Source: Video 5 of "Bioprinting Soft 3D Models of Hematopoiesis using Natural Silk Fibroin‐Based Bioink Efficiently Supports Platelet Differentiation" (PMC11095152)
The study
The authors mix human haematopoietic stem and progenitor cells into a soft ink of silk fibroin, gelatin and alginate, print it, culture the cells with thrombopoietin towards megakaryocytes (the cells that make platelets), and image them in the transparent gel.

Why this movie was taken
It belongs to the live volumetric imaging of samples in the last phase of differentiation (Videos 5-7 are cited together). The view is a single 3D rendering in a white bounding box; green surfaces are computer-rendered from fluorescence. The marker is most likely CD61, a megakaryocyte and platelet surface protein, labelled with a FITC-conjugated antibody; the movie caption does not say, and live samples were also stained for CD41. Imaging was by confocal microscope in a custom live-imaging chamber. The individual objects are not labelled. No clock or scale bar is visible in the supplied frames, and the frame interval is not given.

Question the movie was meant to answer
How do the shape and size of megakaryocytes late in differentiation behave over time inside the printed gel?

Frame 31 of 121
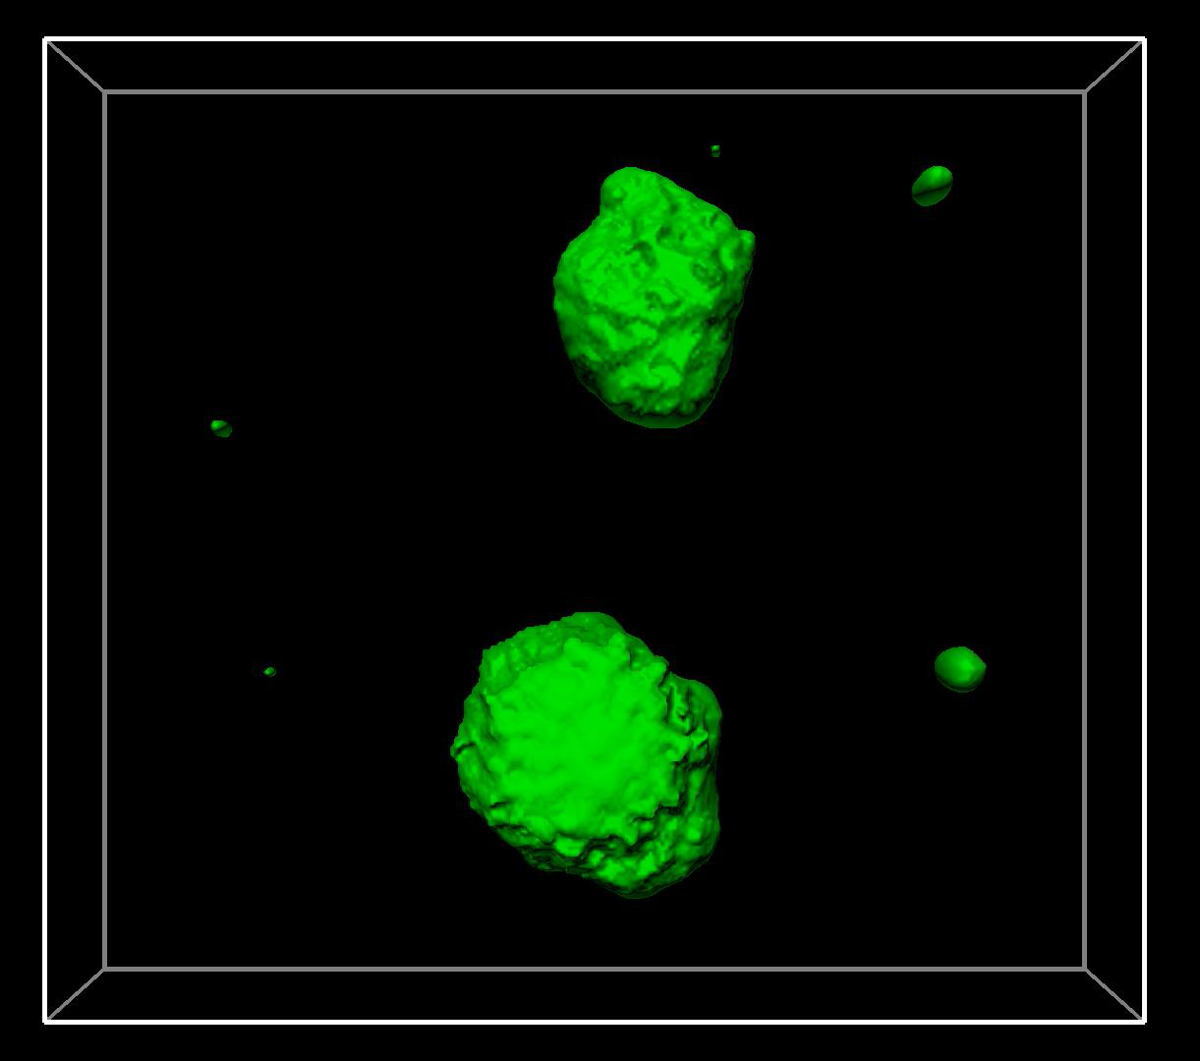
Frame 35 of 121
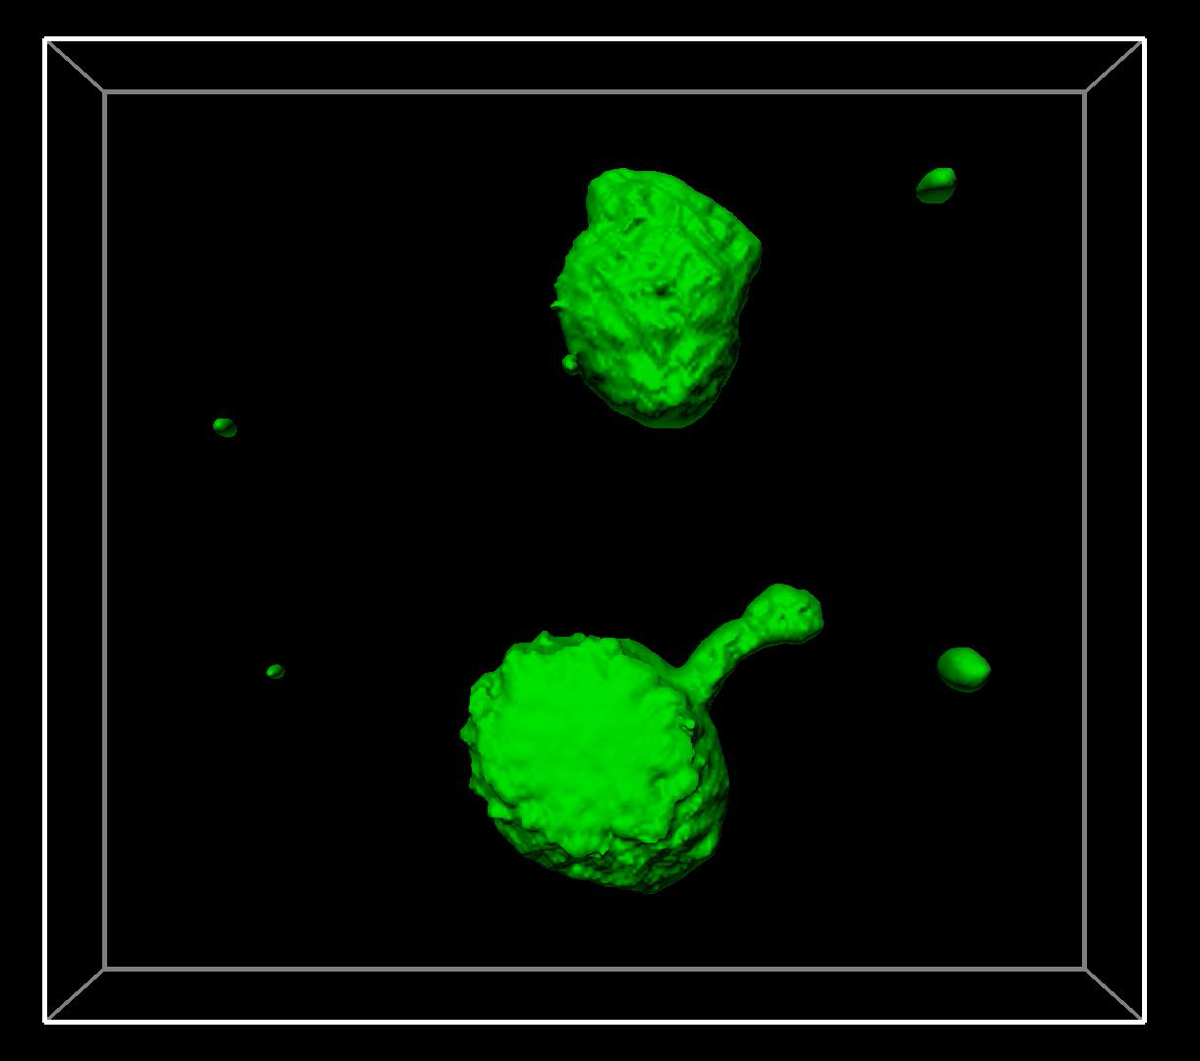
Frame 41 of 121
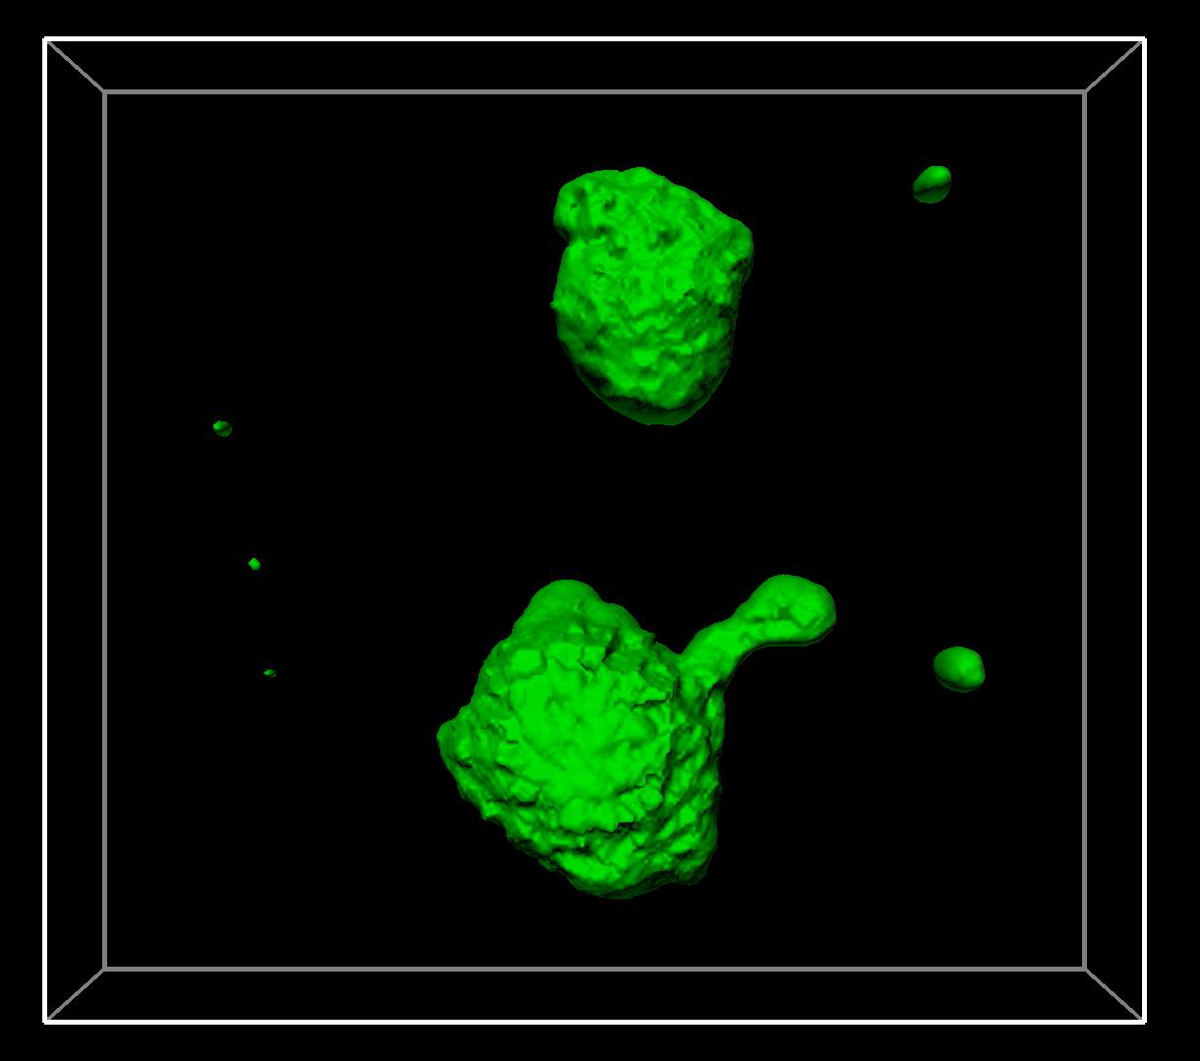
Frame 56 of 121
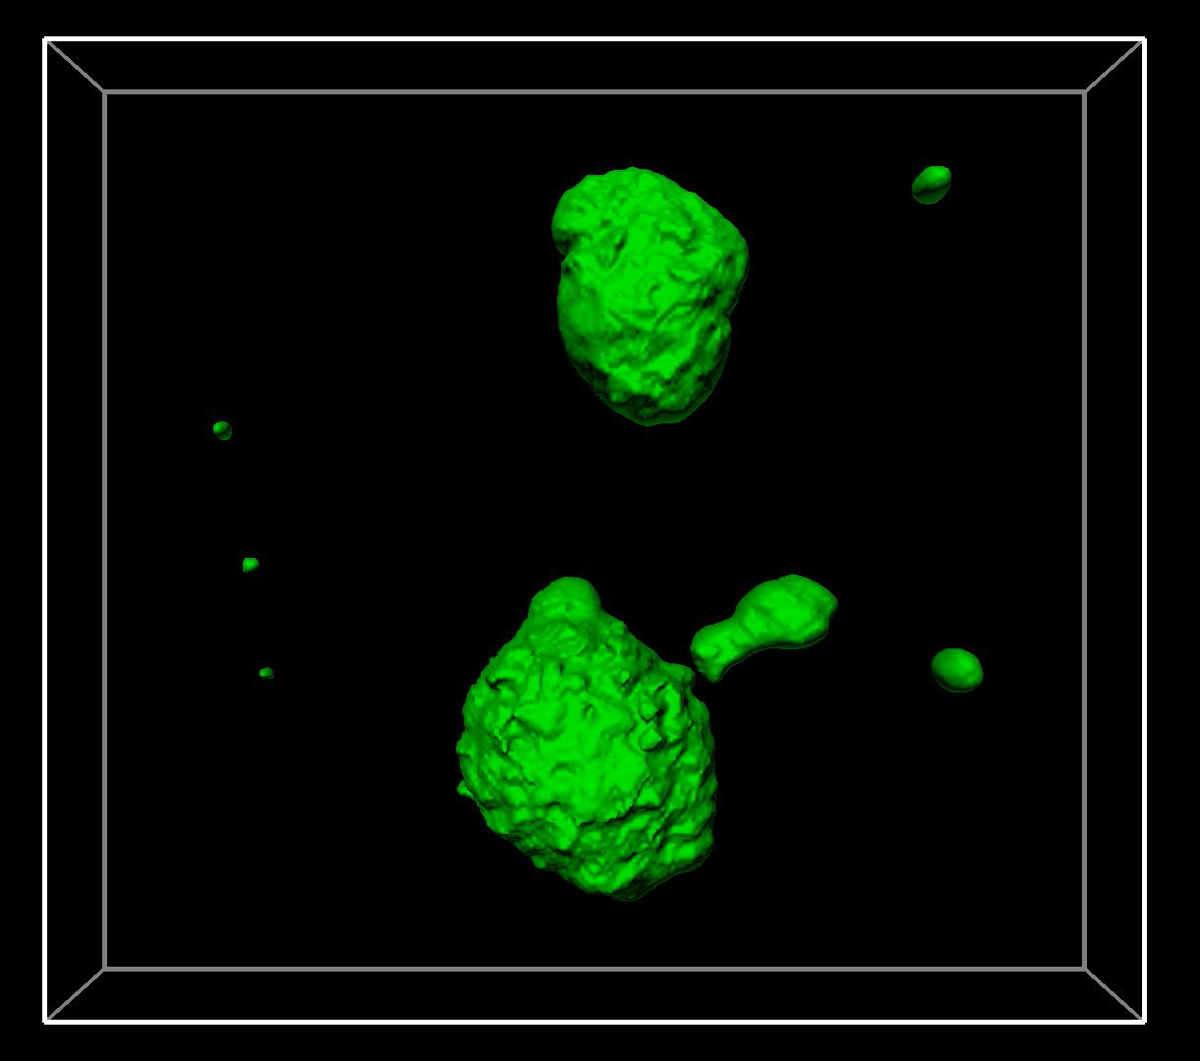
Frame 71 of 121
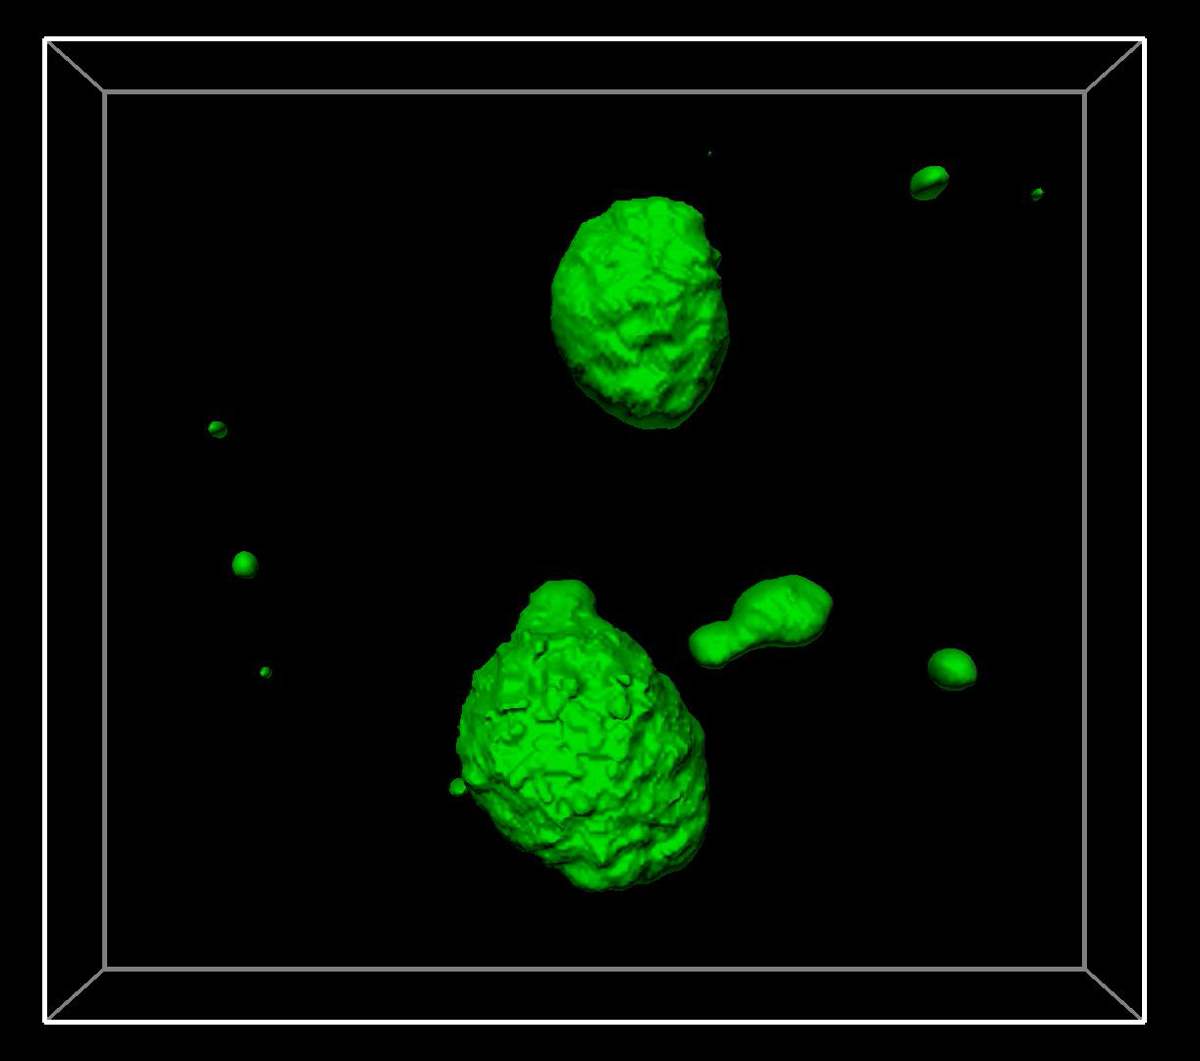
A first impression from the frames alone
The process is cut at its base, leaving a piece far larger than the isolated bodies, with a brief thread-like reconnection. Seen: the shaft is joined at frame 49, separated at 52, bridged by a fine neck at 55 and apart from 56. A small stub remains briefly on the parent. Established: megakaryocytes can shed large proplatelet pieces that mature into platelets later. Inference: this looks like scission at the base rather than budding of a platelet-sized tip, and the reconnection suggests a tether close to the detection threshold. In still gel there is little shear, so an internal constriction or membrane tension may do the cutting.

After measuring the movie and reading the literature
Megakaryocyte process separates at its base in gel
In one filmed event in still gel, a blood-platelet precursor cell puts out a stubby arm that appears to come apart at its root and leaves a piece several times larger than nearby platelet-like bodies; the authors already show this same event in a supplementary figure, and the brief 'reconnection' cannot be told from noise of the computed surface.

Megakaryocytes make platelets by sending out processes that break away. Two limits come first: the movie contains only a computed surface, so membrane continuity across the gap could not be tested, and nothing in it tests what does the cutting.

The larger of two cells puts out one club-ended process between frames 34 and 35. Its root narrows from about 42 px at frame 48 to 10 px at 51; the surfaces are apart at 52-54, joined at 55, and apart from 56 onward. The gap grows from about 12 to 41 px. The piece is 4.6, 7.9 and 11 times the projected area of three isolated bodies. This is 1 event: 1 of 2 cells, 1 of 3 obvious extensions of that cell, and no second case in the only other cell filmed over time.

Could shrinking of the rendered surface fake it? A uniform loss could not: at frame 48 it would need 21 px of erosion, which would erase the isolated body and most of the process. A locally dim root could. Against a clean cut, rendered cell plus piece falls 8% over frames 46-57, the smaller cell falls 6%, and the left lobe withdraws just as the process parts. I put real separation at about 70%.

The rejoining is weak: one frame, flanked by gaps of 4-5 px, in a surface with several px of scatter and near contacts at 54, 56 and 60.

Registered to a stationary body, the tip of the piece does not move; most of the gap comes from the cell edge drawing back to about its earlier place. No visible recoil gives no support to a highly stretched shaft, though gel drag and an unknown frame interval leave tension open. Geometry favours parting at the root over budding of a platelet-sized tip; internal constriction is untested.

The source paper already shows the event. Supplementary Figure S3b has this cell in fluorescence and segmentation, arrows at the root, and the piece recoloured as separate; its legend says proplatelet extrusion and platelet release. Its dark gap supports separation. Figures 5, 6 and 7 add other cells and still volumes. The size comparison is not in the passages read; it makes 'platelet' look generous, and 'proplatelet or preplatelet piece' is my inference.

Large pieces are known. In mouse marrow large protrusions predominate, and in one example the cut lay in the tissue outside flow; large preplatelets are described as a normal intermediate. What remains as new is a one-frame bridge that cannot be told from noise.

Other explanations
1. Dim or thin tether below threshold, process still joined (about 25%). For: bridge at 55, near contacts at 54, 56, 60, coincident fall in rendered area, dim shaft in S3b. Against: dark gap in S3b and steady widening. Not excluded. 2. Real reattachment at 55 (under 10%). For: about 16 px bridge, needing 8 px erosion to part. Against: one frame, flanked by gaps of 4-5 px, in a surface with several px of scatter. 3. Uniform bleaching or threshold shrinkage (under 5%). Tested by erosion and rejected; local dimming belongs to rival 1. 4. Cell edge drawing back from a fixed process, with separation as a consequence (compatible with the main reading, not distinguished from active cutting). For: edge retreat supplies most of the gap and the left lobe withdraws at the same time. 5. Passing neighbour cell or debris (under 5%): joined for 17 frames, surroundings stationary. 6. Imaging damage or cell death: no viability dye, not excluded.

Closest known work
PMC11095152 (source, opened): same event in S3b. Nearest other paper, PMC6211653 (opened): intravital correlative electron microscopy in mouse marrow; over 90% of extensions were large protrusions over 3 um, and in one example a detached protrusion had its scission point in the marrow tissue rather than the lumen, arguing that shear alone is unlikely to cut. Same: large piece parting outside flow. Differs: mouse in vivo, electron microscopy. PMC7614665 (opened): large preplatelets are shed and divide into platelets. PMC10572188 (opened): live bud and proplatelet release in mouse embryos. PMC6745917 (opened): anagrelide, protrusions and particle size; no base cutting found in passages read. PMC3667798 (abstract only): proplatelets in static blood. Left as new: only the single-frame bridge and the size remark, the first indistinguishable from surface noise and the second a measurement on a published event.

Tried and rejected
Uniform surface shrinkage as the cause: tested by eroding joined frames and rejected. Drift: rejected after registration to an isolated body. Recoil: none seen. Lower display threshold in the gap: no link in frames 61-62 and none at 57-59, but frame 60 reads as touching, and a rendered surface cannot reveal dim fluorescence, so this is not a test of a tether. Automatic count of bodies in Video 7: empty result although bodies are visible, so discarded. By eye one body in Video 7 is present at 88-91, absent at 92, present at 93, absent at 94: weak objects blink in these processed movies. Physical sizes: no scale in this movie or in S3b, so none given.

